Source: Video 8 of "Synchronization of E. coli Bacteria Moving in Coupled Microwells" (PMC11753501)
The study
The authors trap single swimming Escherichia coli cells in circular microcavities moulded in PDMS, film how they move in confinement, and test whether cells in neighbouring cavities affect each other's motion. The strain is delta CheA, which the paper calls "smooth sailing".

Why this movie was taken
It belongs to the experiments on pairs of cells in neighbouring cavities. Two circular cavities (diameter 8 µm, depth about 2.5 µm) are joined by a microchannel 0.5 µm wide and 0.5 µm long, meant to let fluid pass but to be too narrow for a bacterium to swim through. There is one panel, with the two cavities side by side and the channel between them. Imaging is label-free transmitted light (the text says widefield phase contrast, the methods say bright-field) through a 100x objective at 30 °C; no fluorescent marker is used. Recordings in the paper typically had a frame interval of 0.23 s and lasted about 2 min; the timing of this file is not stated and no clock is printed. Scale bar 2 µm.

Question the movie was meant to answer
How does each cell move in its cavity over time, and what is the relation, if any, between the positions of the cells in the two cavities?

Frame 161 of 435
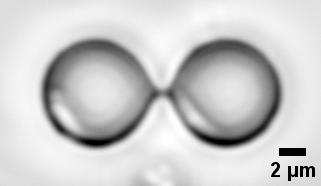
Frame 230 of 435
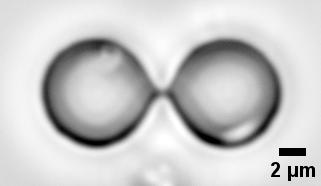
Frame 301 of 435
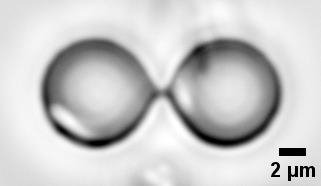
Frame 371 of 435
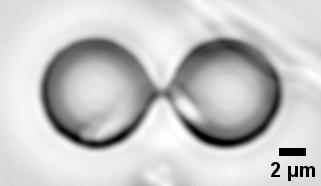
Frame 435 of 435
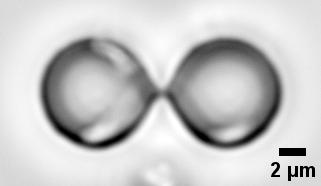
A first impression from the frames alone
The last visitor seems to follow the cavity wall, so it may have entered. Seen: a blurred object arrives near the junction from outside, a rod appears just inside the rim, and it covers about a quarter turn by frame 435, lying sharp along the lower wall like a resident. Earlier visitors crossed and left. The right cell is still in its own cavity at frame 435, so it did not come through the channel. Inference: it may have slipped under or over the rim, which would mean the trap can leak cells. Identity between the two rods in the left cavity is not certain over so few frames.

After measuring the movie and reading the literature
A second bacterium drops into an open well
In the last three frames one free-swimming bacterium probably enters an already occupied open-topped well and turns along its wall, an ordinary kind of event that the authors describe in their supplement.

Two needed tests cannot be run: the movie stops at frame 435, so whether the visitor stays is unknown, and there is no focal stack, so its depth is not measured.

These cavities are not closed boxes. Bacteria swim above a moulded PDMS surface, drop into a well, circle its wall and leave after about a minute on average. The question is whether the last visitor in Video 8 dropped into the left well, which already held a cell.

What is seen is clear. A blurred object comes from the top edge and reaches the notch between the wells at frame 432. From 433 to 435 a second rod lies inside the left outline, first by the neck, then at lower right, then along the lower wall. It moves about 38 degrees per frame; the resident's median is 34. The right cavity keeps its own cell in all 18 frames checked, so the newcomer did not use the channel.

Entry is an inference. I examined three visitors that appeared as a second rod in the left outline. Two, at 204-206 and 401-403, kept their heading, met the wall 50 to 88 degrees off its direction and left. One, the last, turned its axis by 59 degrees in two frames and ended 12 degrees off, within the residents' range. At 435 its image matches the mean resident (0.93). Against this, frame 434 does not look like a resident: correlation 0.62, axis, radius and off-tangent angle all fall outside the resident range. This may be a cell still turning toward the wall, or one crossing above it. I put entry at about 80%.

Other movies support the kind of event. In Video 9 a visitor arrives over the right cavity at about frames 312-314, and two rods are present in sampled frames up to 399. Thus entry was followed in 1 of 5 other movies; two rods in one well were seen in 2 of 5, adding Video 1. Sampled frames of Videos 2 and 7 show none.

The authors know this. Their supplement says that when "a second cell jumped in, one of the two was often quickly forced out", and Table I shows a doubly occupied 7 µm well marked for discarding. "The trap can leak" is therefore the normal loading and unloading of an open well. Only this instance is new. Figure 3b ends near 83 s, before the entry if it plots this recording (inference).

The resident slows as the visitor arrives, but two earlier slow episodes exist, so no effect of the visitor on the resident is claimed.

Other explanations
1. A cell crossing over the mouth without entering, or entering and leaving after 435: about 17%. For: two of three examined visitors did leave, after two to three frames as bright rods, and frame 434 fits a less tangent, more inward rod. One crosser was also near-tangent at first (-11 degrees at 401). Against: the crossers kept their heading (41 to 42 degrees; 59, 53, 45 degrees) and ended 88 and 50 degrees off tangent at the rim, whereas the last visitor turned 59 degrees and ended 12 degrees off. Two crossers are a small control.
2. The right-hand cell passing through the channel: under 1%. The right cavity keeps one smoothly moving rod in all 18 frames 418-435.
3. The resident dividing or imaged double: under 2%. An outside mark is present just before, and the new rod first appears about 100 degrees away.
4. Splice or display artefact: under 1%. The right cell and background run on without a visible break.

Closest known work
PMC11753501 (source, opened) is the nearest: it states and illustrates a second cell entering a small well. Left as new: only this single instance, at the end of Video 8. PMC7326100 (opened): smooth-swimming delta-cheY E. coli leave traps by reversing; related to leaving, not entering. PMC8112864 and PMC10654606 (seen in search only, not opened): bacteria in circular microwells and single bacteria in microwells; entry not checked.

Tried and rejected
Brightness or two rods as proof of entry: rejected, because crossers at 205-206 and 401-403 give the same. Centroid path alone: weak, since a chord near the wall gives similar angular steps. Right-cavity multiple-blob detections at 344-370 accompany bright bands that extend outside the rim and were not taken as entries. No clock is printed, so speeds in µm/s were not relied on. My earlier statement that the large tracked jumps come from crossers was not checked frame by frame and is withdrawn.

